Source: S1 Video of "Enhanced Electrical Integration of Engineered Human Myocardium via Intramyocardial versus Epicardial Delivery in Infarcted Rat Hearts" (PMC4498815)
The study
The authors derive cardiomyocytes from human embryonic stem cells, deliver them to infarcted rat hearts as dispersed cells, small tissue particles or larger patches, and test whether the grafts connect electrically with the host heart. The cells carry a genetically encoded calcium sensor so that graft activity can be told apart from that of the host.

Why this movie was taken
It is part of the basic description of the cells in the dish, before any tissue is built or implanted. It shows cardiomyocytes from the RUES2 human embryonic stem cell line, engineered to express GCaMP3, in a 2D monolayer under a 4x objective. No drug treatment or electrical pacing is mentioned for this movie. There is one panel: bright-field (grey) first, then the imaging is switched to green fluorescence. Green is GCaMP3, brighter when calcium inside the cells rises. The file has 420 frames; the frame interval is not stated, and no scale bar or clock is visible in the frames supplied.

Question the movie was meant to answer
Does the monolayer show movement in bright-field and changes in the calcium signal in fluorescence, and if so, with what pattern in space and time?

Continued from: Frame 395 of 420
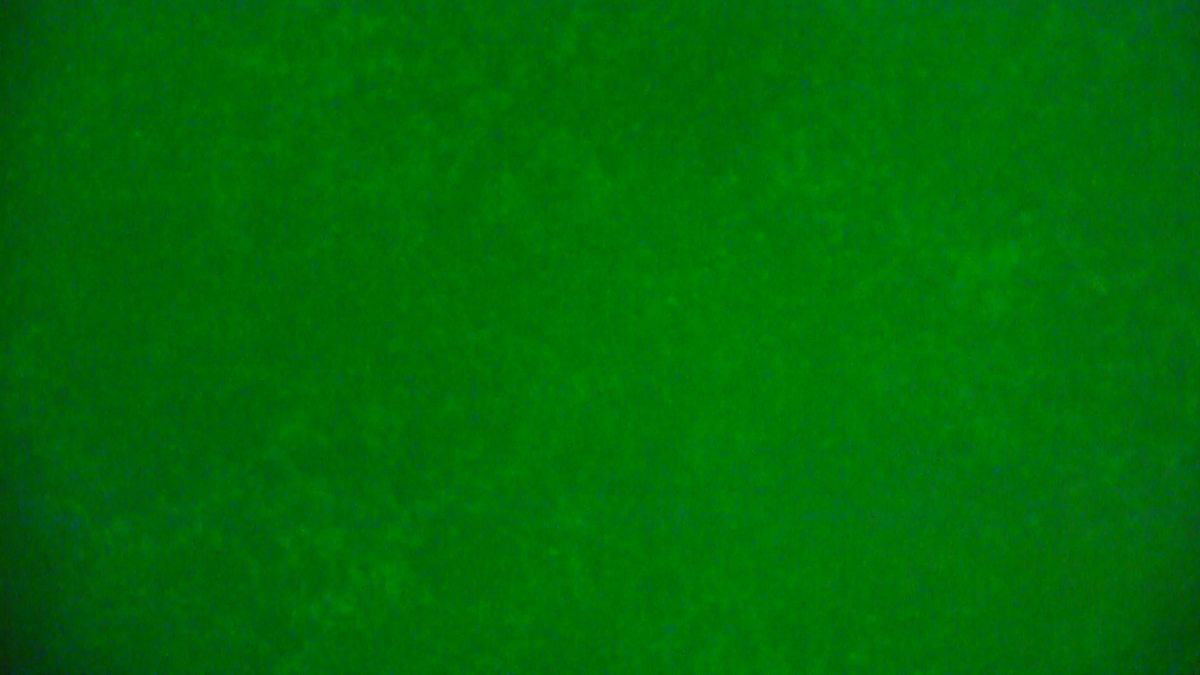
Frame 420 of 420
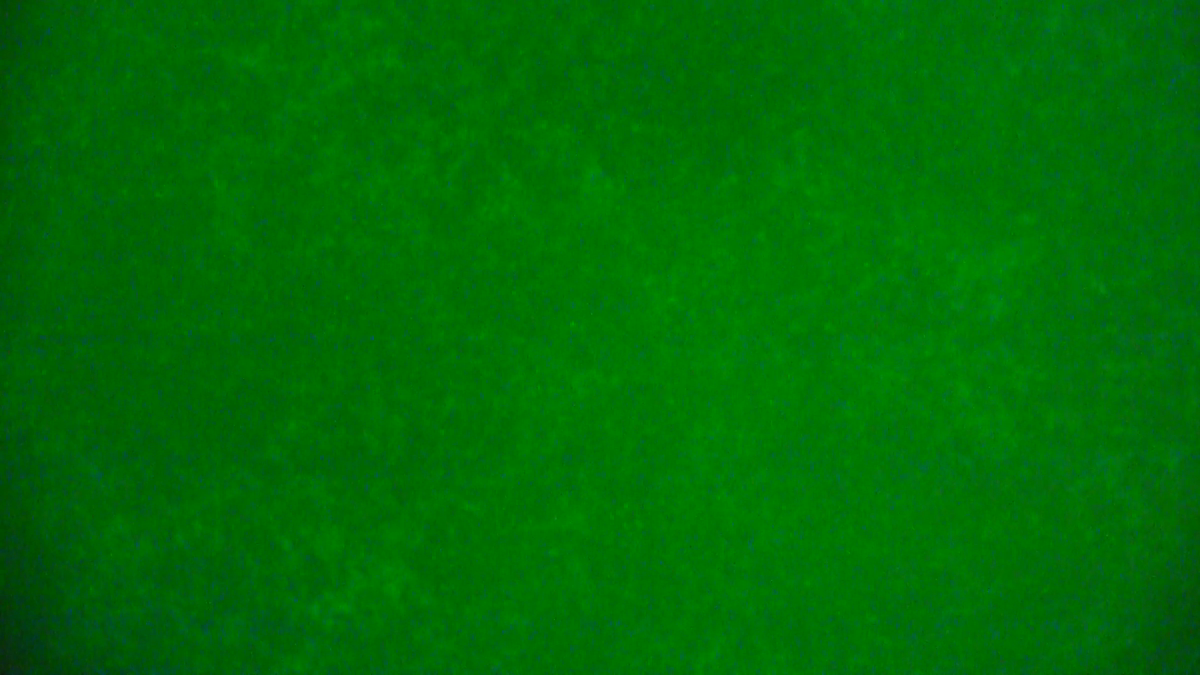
The cardiomyocytes carry one calcium wave across the sheet toward the upper right, and the next begins before it has cleared. GCaMP3 brightens in the lower-left cells (395), then in the clusters left of centre (399), a slanting central band (403 to 407) and an arc above it (412 to 416). By 416 to 420 the lower-left cells are bright again while the arc persists. The cycle remains about 27 frames.

Central cells brighten over about six frames and fall back over ten to twelve, as expected if sarcoplasmic reticulum release is followed by slower clearance and GCaMP3's own lag. The swing is largest where the sheet looked dark and dense in bright-field and smallest at the bright spots, which fits tracts rich in myocytes separated by gaps or thin places. Gap-junction current probably carries the wave, while refractory cells behind it prevent back-propagation. Calcium and the bright-field beat share period, spacing and direction; whether a focus or re-entry drives them remains open.

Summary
These human cardiomyocytes form a confluent sheet that beats by spontaneous, travelling waves of calcium and contraction. No pacing is mentioned, so excitation probably arises within the culture. In hESC-derived cardiomyocytes, L-type calcium entry triggers sarcoplasmic reticulum release (PMC2671137). SERCA and the sodium-calcium exchanger probably then clear the calcium, while gap-junction current excites the next cells.

In bright-field (frames 1 to about 204) nearly the whole sheet is pulled and recoils about every 27 frames, typically by 10 µm, without lasting change. Frames 206 to 217 repeat the bright-field landmarks, still beating: they show mainly lamp light through the green filter. The lamp is lost at 217 to 218. GCaMP3 waves are detectable from about 222, clear by 236, and continue to 420. Real time is unknown; micrometre values assume the magnification of the paper's 4x microwell movie.

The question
Yes to both. In bright-field, local shortening recurs every 27.3 frames and sweeps from the lower left toward the upper right. In fluorescence, GCaMP3 rises and falls every 27.4 frames along the same path (best followed at 395 to 420). Both waves have the same spacing, about 1.4 mm, and advance about 50 µm per frame, so the sheet is activated in sequence rather than all at once.

Calcium and motion are never recorded together, so their order within a beat is not directly measured. Extending the beat rhythm across the switch, both start within about a frame of each other, and shortening peaks about three frames before GCaMP3. That does not mean contraction precedes calcium, because the sensor is slow. Cells crowding together as they shorten could add a little to the brightness.

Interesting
1. Wavefronts are so close that more than one occupies the field. Spacing times beat rate gives conduction velocity: at one to two beats per second it would be about 1.4 to 3 mm/s, far below the 35 to 120 mm/s reported for hESC-derived monolayers (PMC5339708). I am confident of the short spacing, less of the scale, and unsure of the cause: weak coupling, inactivated sodium current or non-myocytes. Voltage mapping with a scale and clock, and connexin-43 staining, would test this.

2. Route and rhythm hold from bright-field to the last frame. A fixed pacemaker outside the view or an anchored re-entrant circuit could do this. Beating hESC-derived atrial sheets have been driven from one site, and stable rotors could be induced in them by pacing (PMC5509676), so both are plausible; I cannot choose. Imaging the whole dish would show an origin or a rotating core; a premature stimulus might end re-entry but should only reset a focus.

3. The calcium swing is largest in tissue that looked dense in bright-field, while movement is seen almost everywhere. Thin areas may be dragged passively by myocyte-rich tracts; my confidence is moderate. Troponin staining of the same field, simultaneous calcium and motion recording, and a myosin inhibitor would separate active from passive movement and remove any crowding effect on GCaMP3.

